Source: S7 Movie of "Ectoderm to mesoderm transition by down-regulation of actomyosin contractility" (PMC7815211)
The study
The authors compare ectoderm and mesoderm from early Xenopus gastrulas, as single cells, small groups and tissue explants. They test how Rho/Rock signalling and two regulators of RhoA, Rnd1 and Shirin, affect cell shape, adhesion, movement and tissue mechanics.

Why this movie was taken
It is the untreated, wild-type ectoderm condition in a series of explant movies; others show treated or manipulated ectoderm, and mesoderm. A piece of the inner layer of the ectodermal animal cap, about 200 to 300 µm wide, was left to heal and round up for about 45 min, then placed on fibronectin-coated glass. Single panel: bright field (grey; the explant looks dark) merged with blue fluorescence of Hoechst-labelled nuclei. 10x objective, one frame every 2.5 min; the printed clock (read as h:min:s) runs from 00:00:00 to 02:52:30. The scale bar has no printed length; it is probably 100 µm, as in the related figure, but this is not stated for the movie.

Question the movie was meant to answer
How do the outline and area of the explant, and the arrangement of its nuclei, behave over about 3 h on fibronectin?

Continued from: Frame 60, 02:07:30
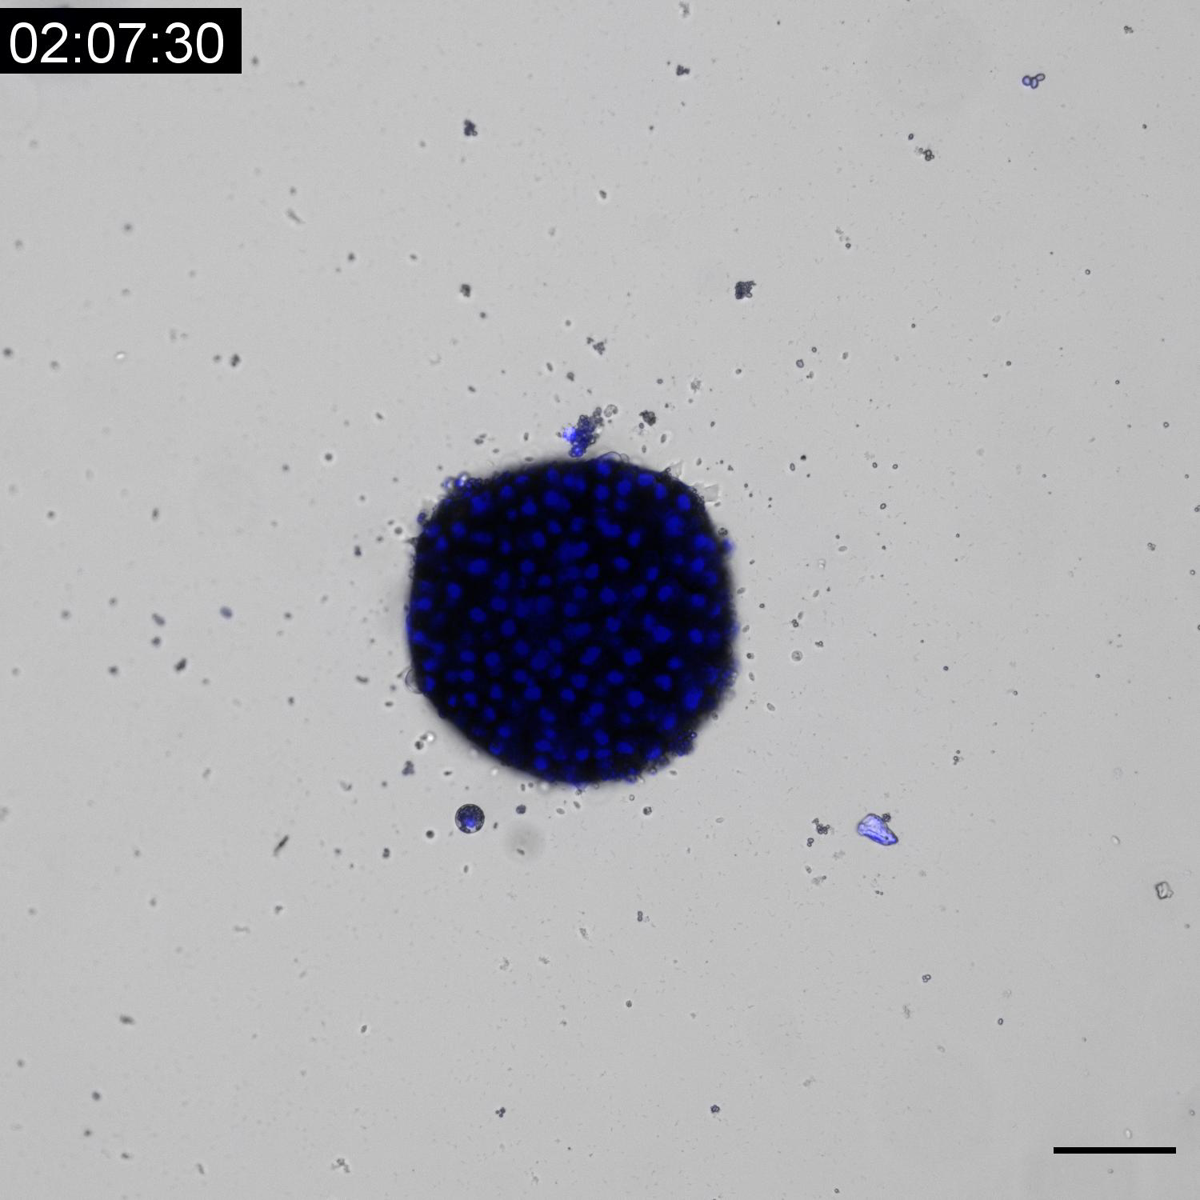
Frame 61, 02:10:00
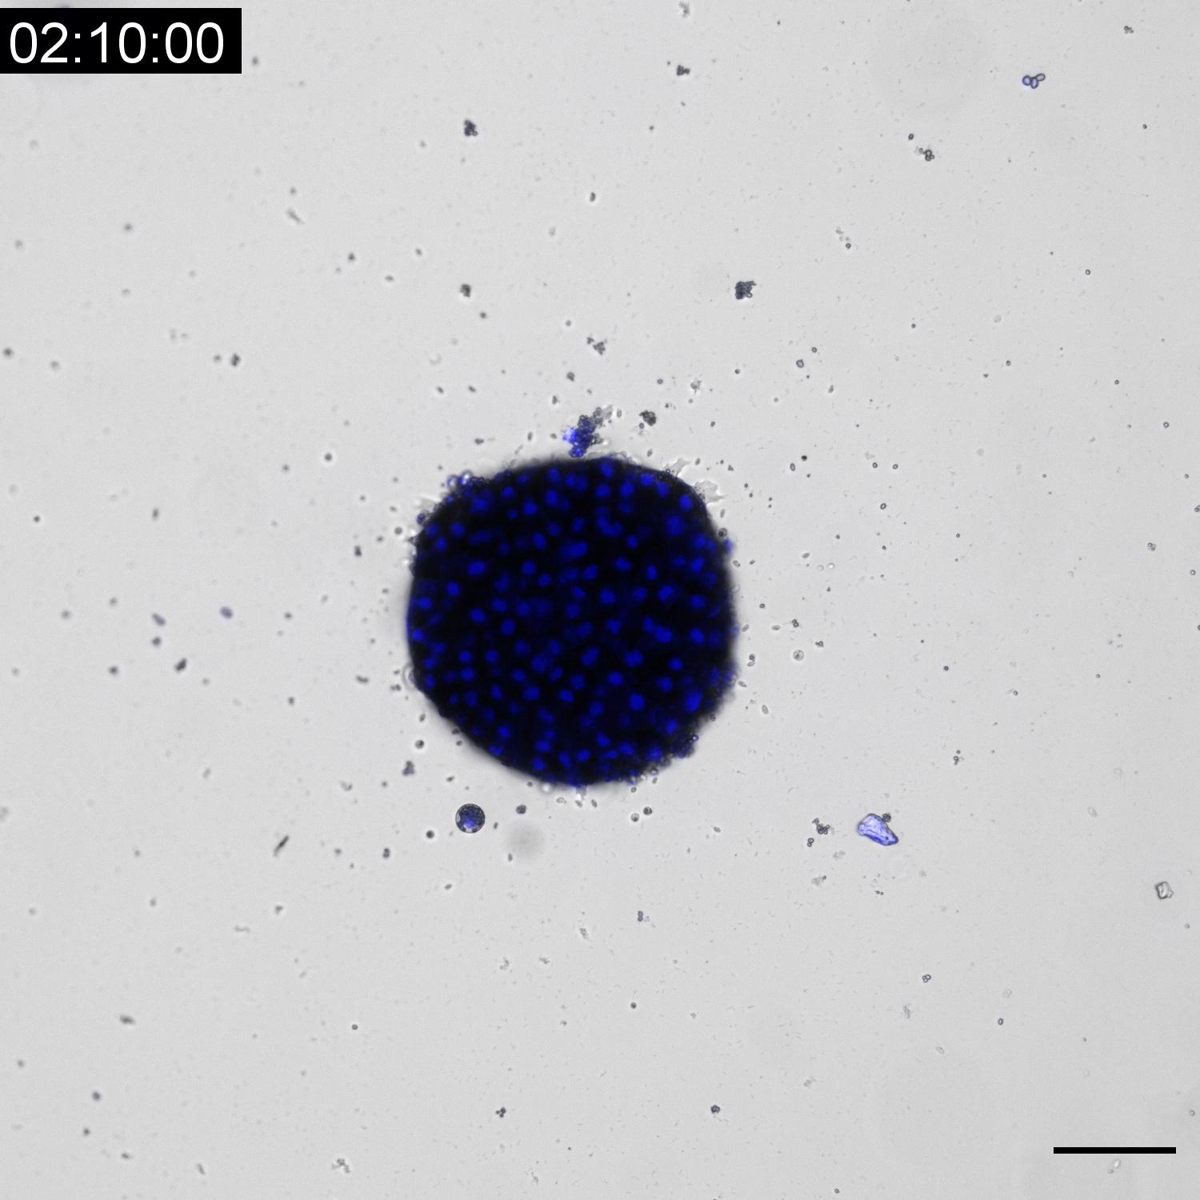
The ectoderm keeps remodelling thin protrusions at its margin, while the tissue behind them stays put. At the upper shoulder farther from the sphere, the broad translucent sheet becomes ragged and pointed, and a neighbouring one lengthens into a tapered flap roughly 10 to 15 µm long (if the bar is 100 µm). Similar faint, jagged fringes now show at the opposite upper shoulder. Clear, yolk-free sheets that change shape within minutes favour actin-driven lamellae over inert membrane, probably gripping fibronectin only briefly, although loosened membrane remains possible.

The clear arc beside the granular cluster shrinks, and the profile on the flank nearer the sphere becomes rounder, both compatible with blebbing.

The dark edge does not measurably advance and nuclei largely keep their neighbours, with outward movement of only a fraction of a micrometre, so this protrusive activity is not yet producing visible spreading; cohesion and cortical tension probably still outweigh any traction at the edge. The sphere remains round and in place.

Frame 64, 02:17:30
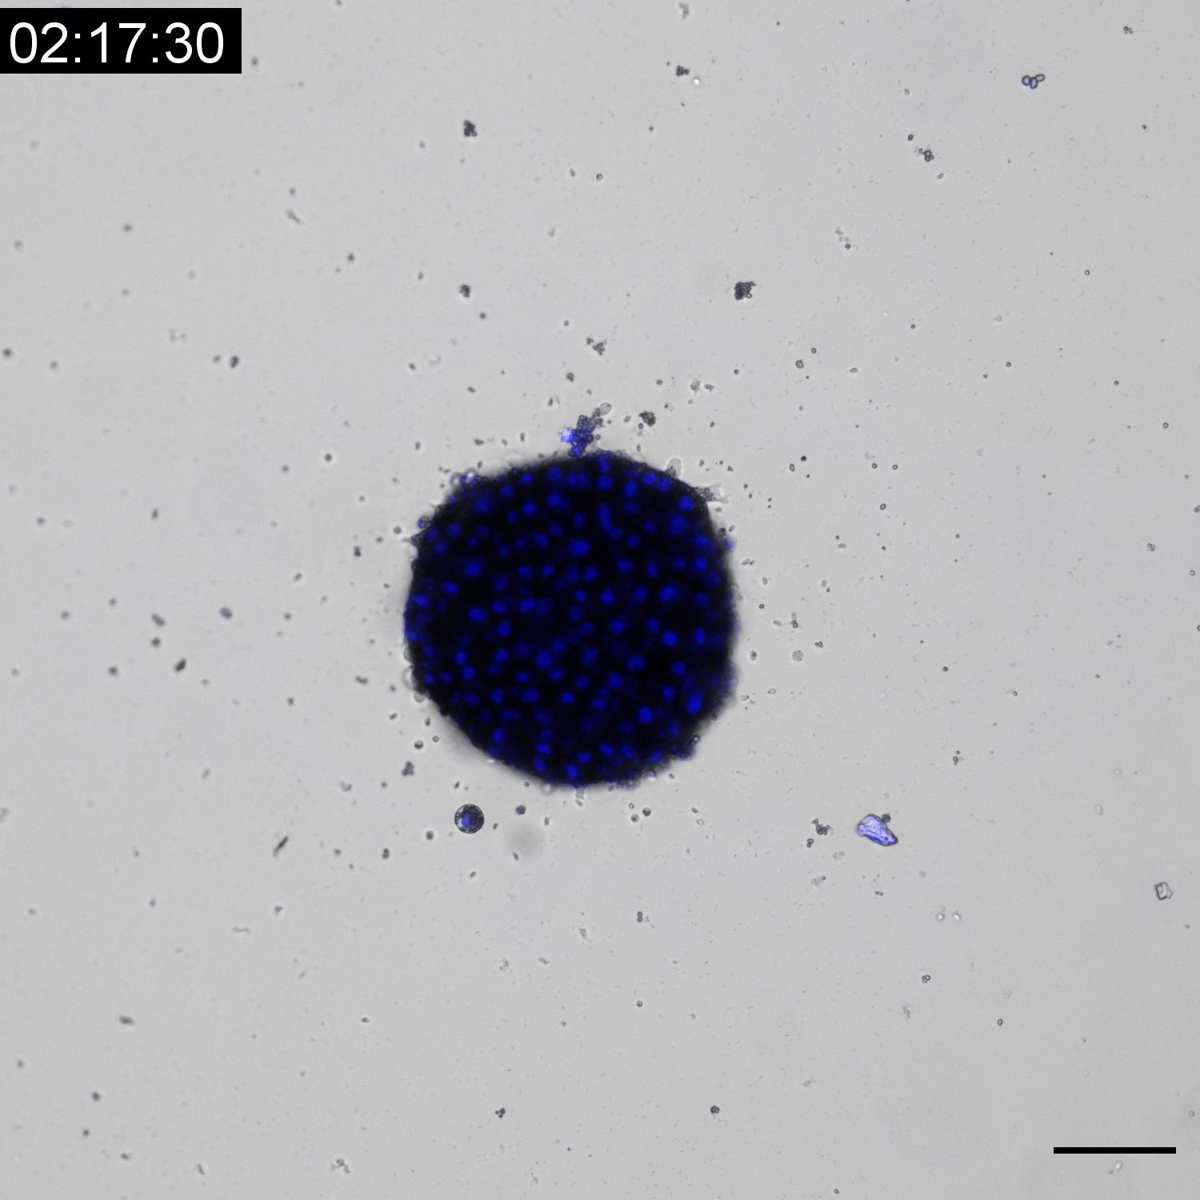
The ectoderm replaces its thin sheets with short, thicker points, while the mass behind them stays compact. At the upper shoulder farther from the detached sphere, most of the ragged translucent sheet is gone by 02:12:30. A dark, granular corner then stands out there, carrying a clear rounded lobe at 02:15:00 and ending more pointed at 02:17:30, while a clear flap remains beside it. The granules suggest that yolk-bearing cytoplasm has entered the base of a protrusion, although a loosened surface cell or adhering debris could look similar. A smaller dark point also forms at the opposite upper shoulder.

Turnover within minutes fits protrusions that grip fibronectin briefly and then withdraw, with some blebbing mixed in. The upper edge bulges several micrometres toward the granular cluster (if the bar is 100 µm), but the total area rises by less than 1%. About 80% of the outer Hoechst-labelled nuclei move outward, by about 2 µm, with neighbours largely kept, so a slow, cohesive outward flow of the in-focus layer accompanies this patchy edge activity.

The sphere stays round in place while its Hoechst signal shifts from side to side, again consistent with rocking on a weak contact.

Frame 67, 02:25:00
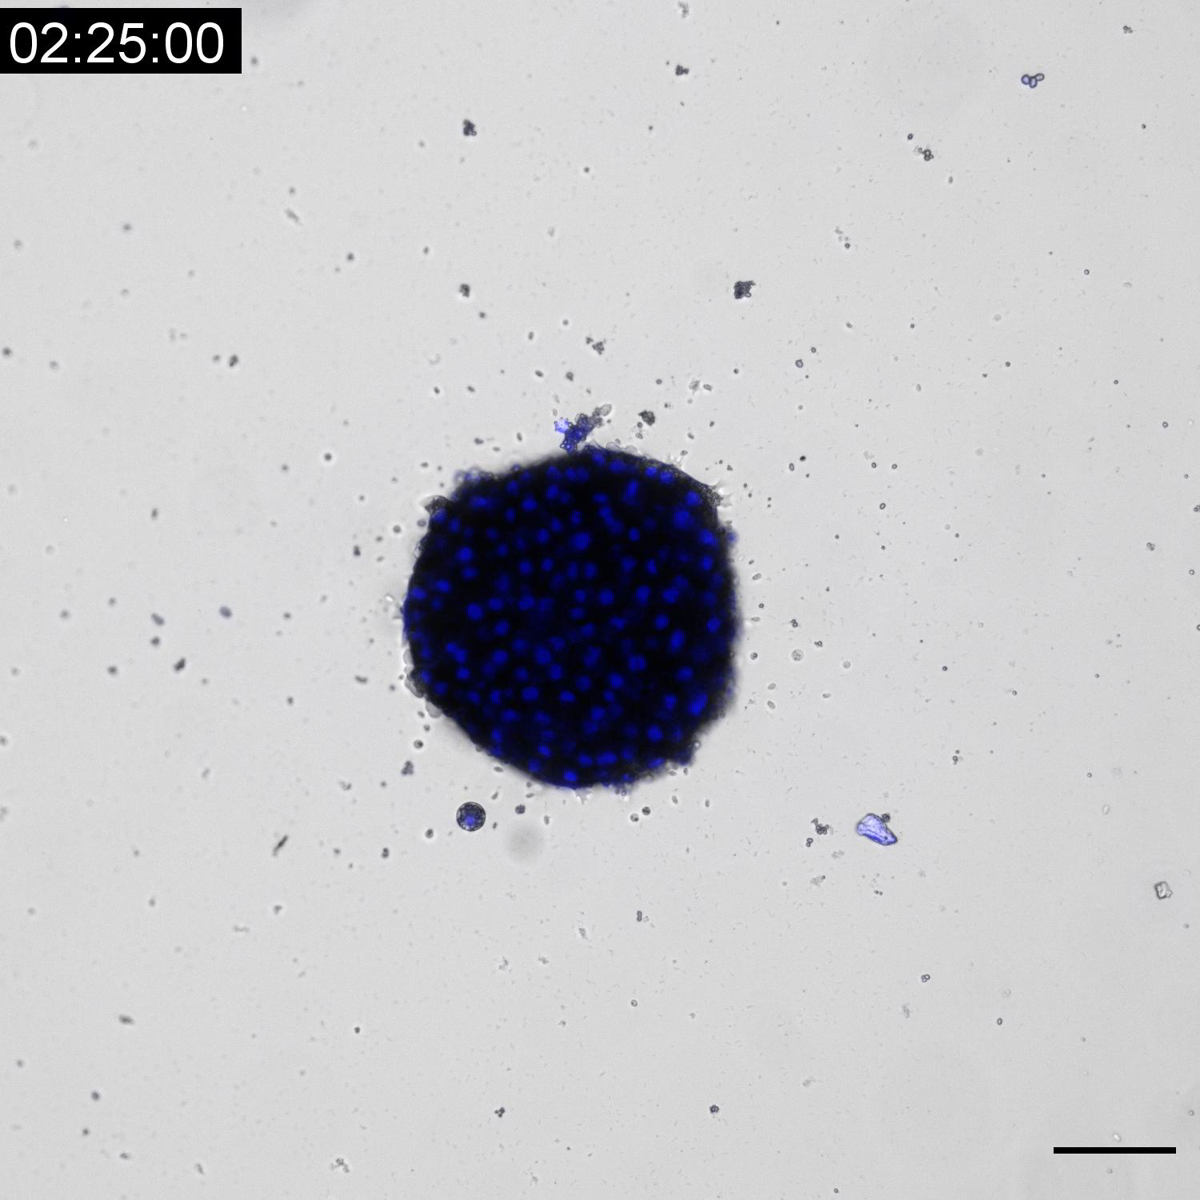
The ectoderm begins to expand slightly as it turns over protrusions at several points around its margin. Its projected area rises by about 2% over these 7.5 min, after allowing for the brighter field, and over 90% of the outer Hoechst-labelled nuclei move outward, by about 3 µm (if the bar is 100 µm). The in-focus layer is therefore flowing outward collectively, on all sides, and the visible edge is now following it a little. Part of the area gain is the protrusions themselves.

At the upper shoulder farther from the detached sphere, the granular corner draws into a sharp point with a concave edge beside it by 02:20:00, then becomes blunter by 02:25:00 as its clear flap shrinks. A concave edge beside a point would suit a cell briefly pulling on fibronectin and stretching its neighbours before its grip fails, though loosened surface material remains possible.

The opposite shoulder loses its small point, and a broader granular lump with a clear fringe appears nearby by 02:25:00. Rounded lobes on the flank below swell at 02:20:00 to 02:22:30 and then shrink, a cycle that fits blebbing, while a fine fringe appears between them. These sites act separately, and cohesion and cortical tension probably still keep the expansion slow. The sphere remains round and in place.

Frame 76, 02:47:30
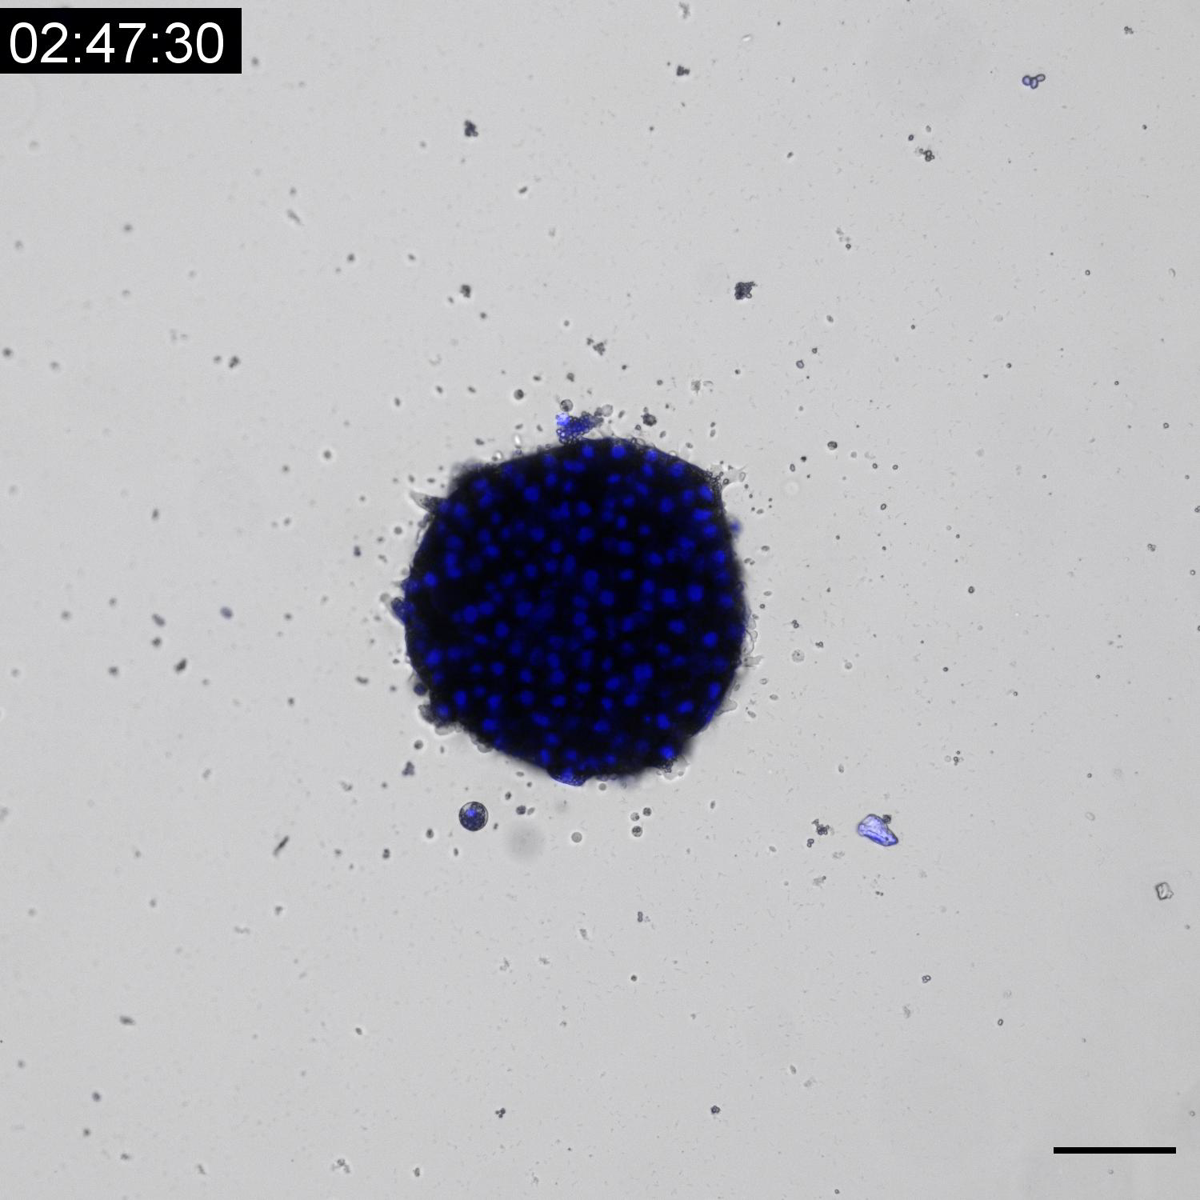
The ectoderm's marginal activity becomes stronger and more widespread, and the tissue spreads slowly behind it. The projected area rises by about 3% over these 22.5 min, and over 90% of the outer Hoechst-labelled nuclei that can be followed move outward, by about 7 µm (if the bar is 100 µm). New nuclei come into view among them, so nuclei stay evenly spread; cells may be moving in from deeper layers, dividing, or simply coming into focus.

At the upper shoulder nearer the sphere, a sharp, granular spike about 15 to 20 µm long is clear by 02:45:00. The other shoulder keeps short points, and new clear fringes appear along the flank below it. At the lower edge, a Hoechst-positive corner is pointed at 02:40:00 to 02:45:00, then blunter by 02:47:30, as if a cell's grip on fibronectin had failed. On the flank above the sphere, several granular, Hoechst-positive lobes stand out by 02:40:00, one nearly pinched into a separate ball, so whole cell bodies probably now bulge from the edge, though stained debris remains possible.

The outline shifts about 7 µm toward the granular cluster, while the in-focus nuclei as a group barely shift, which argues against passive drift of the whole explant. Cohesion probably still dominates, since no cell migrates away. The sphere remains round.

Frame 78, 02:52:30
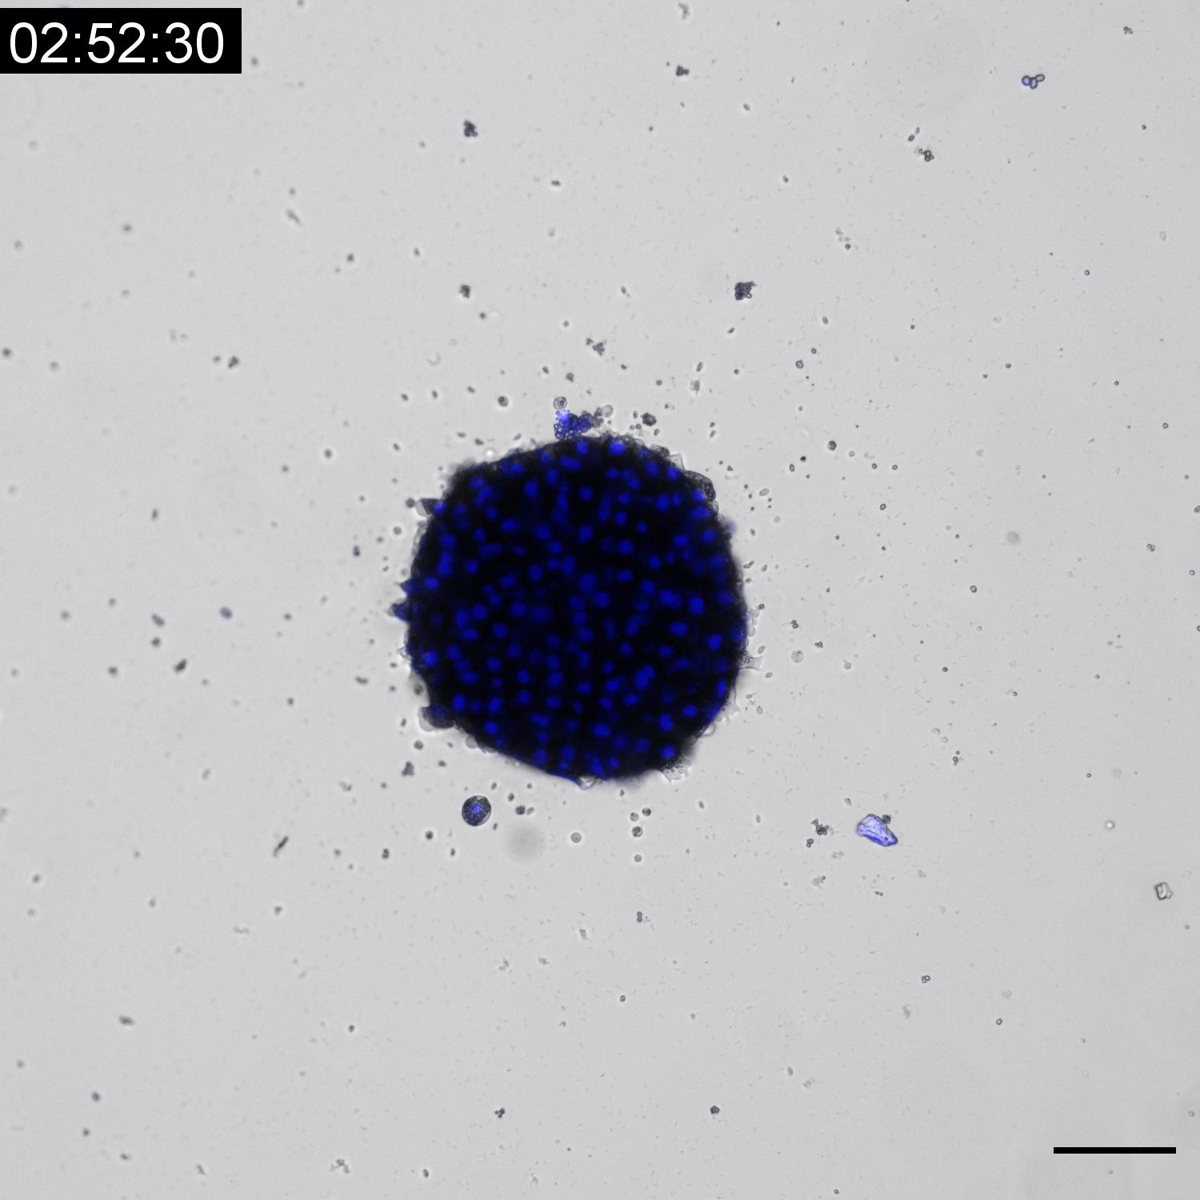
The ectoderm ends the movie cohesive, still forming and withdrawing protrusions one site at a time. On the flank above the sphere, the Hoechst-positive bump swells into a round lobe at 02:50:00, then becomes two dark points by 02:52:30. The pale spike at the shoulder above it thickens into a granular wedge, with Hoechst signal near its base at 02:50:00. Cytoplasm, and perhaps whole cell bodies, is therefore probably entering some protrusions. At the opposite shoulder, sharp points give way to a blunt granular lobe, while the lower Hoechst-positive corner flattens, leaving a small clear bleb. Such reversals suit weak, brief grips on fibronectin.

Width, height and area are unchanged within the rim's uncertainty over these 5 min, so the slow expansion pauses at the outline. The outer nuclei still drift outward by about 1 µm on average, though only about 60% of them do so. After nearly 3 h, cadherin cohesion and cortical tension probably still outweigh traction, although this movie measures neither. The sphere moves about 5 µm toward the explant (if the bar is 100 µm) but stays round and separate.

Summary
The ectoderm behaves like a cohesive, viscous drop that keeps a compact outline while its base slowly flattens. Cadherin adhesion and Rho/Rock-driven cortical tension, known from other work, probably minimise its free surface, while integrin binding to fibronectin pulls against them. From 00:00:00 to 00:35:00 the angular explant rounds up and its width falls from about 296 to 273 µm (if the bar is 100 µm). It then narrows to about 268 µm by 01:40:00 and widens to about 283 µm by 02:52:30. Throughout, the sharply seen Hoechst-labelled nuclei move outward from the centre, unevenly but averaging about 14 µm per hour at a radius of 100 µm, even while the outline contracts. Translucent, lamella-like sheets appear on one shoulder from 00:55:00 and turn over there; after 02:00:00 sheets, points and blebs spread around much of the rim and thicken. Loose material drops off around 01:00:00, and a probable single cell separates by 01:40:00 and stays round.

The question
The outline goes from angular (00:00:00) to nearly circular (00:15:00 to 01:20:00), then to slightly angular with marginal protrusions. Projected area falls by about 11% by 00:35:00 and 14% by 01:40:00, then regains about 10%, ending near 95% of its starting value; the early blur makes the first figures the least certain. The ectoderm therefore does not spread appreciably beyond its original footprint in 3 h, whereas in the companion movies Y27632-treated ectoderm and control mesoderm more than double their area. The nuclei do stream outward, on all sides. They keep a similar number in focus because tracks begin mainly in the interior and end mainly at the rim, so cells probably enter this layer from deeper ones or by division and leave it at the edge, though depth and focus are unresolved. Among nuclei followed throughout, about 85% of neighbouring pairs persist over 30 min and 76% over 60 min. Rearrangement is therefore slow but present, within the limits of tracking. One explant without tension measurements cannot establish the mechanism.

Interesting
First, in-focus nuclei flow outward while the outline shrinks or holds. I am sure of the flow and less sure of its cause. Particles on the glass are sharp in the same frames and the rim sharpens with time, which suggests a basal layer spreading under overhanging flanks until it reaches the visible edge. Side views or optical sections through the base, on fibronectin versus a non-adhesive surface, would test this.

Second, the outline's centre moves about 34 µm relative to fixed particles between 00:35:00 and 02:52:30, toward the shoulder that first makes protrusions, whereas the in-focus nuclei as a group move only about 10 µm. The difference is fairly certain. An anchored base beneath a leaning or rolling mass could explain it, with traction at the active shoulder as one cause. Traction-force imaging and repeats on non-adhesive glass would help separate these.

Third, the probable shed cell stays round beside the explant for over an hour, although fibronectin is available. It may be dying, or it may adhere weakly: in other work, uninduced animal cap cells attach to fibronectin but spread and migrate after activin treatment (PMC2871791). A viability dye, and seeding healthy single cells alongside, would test this.

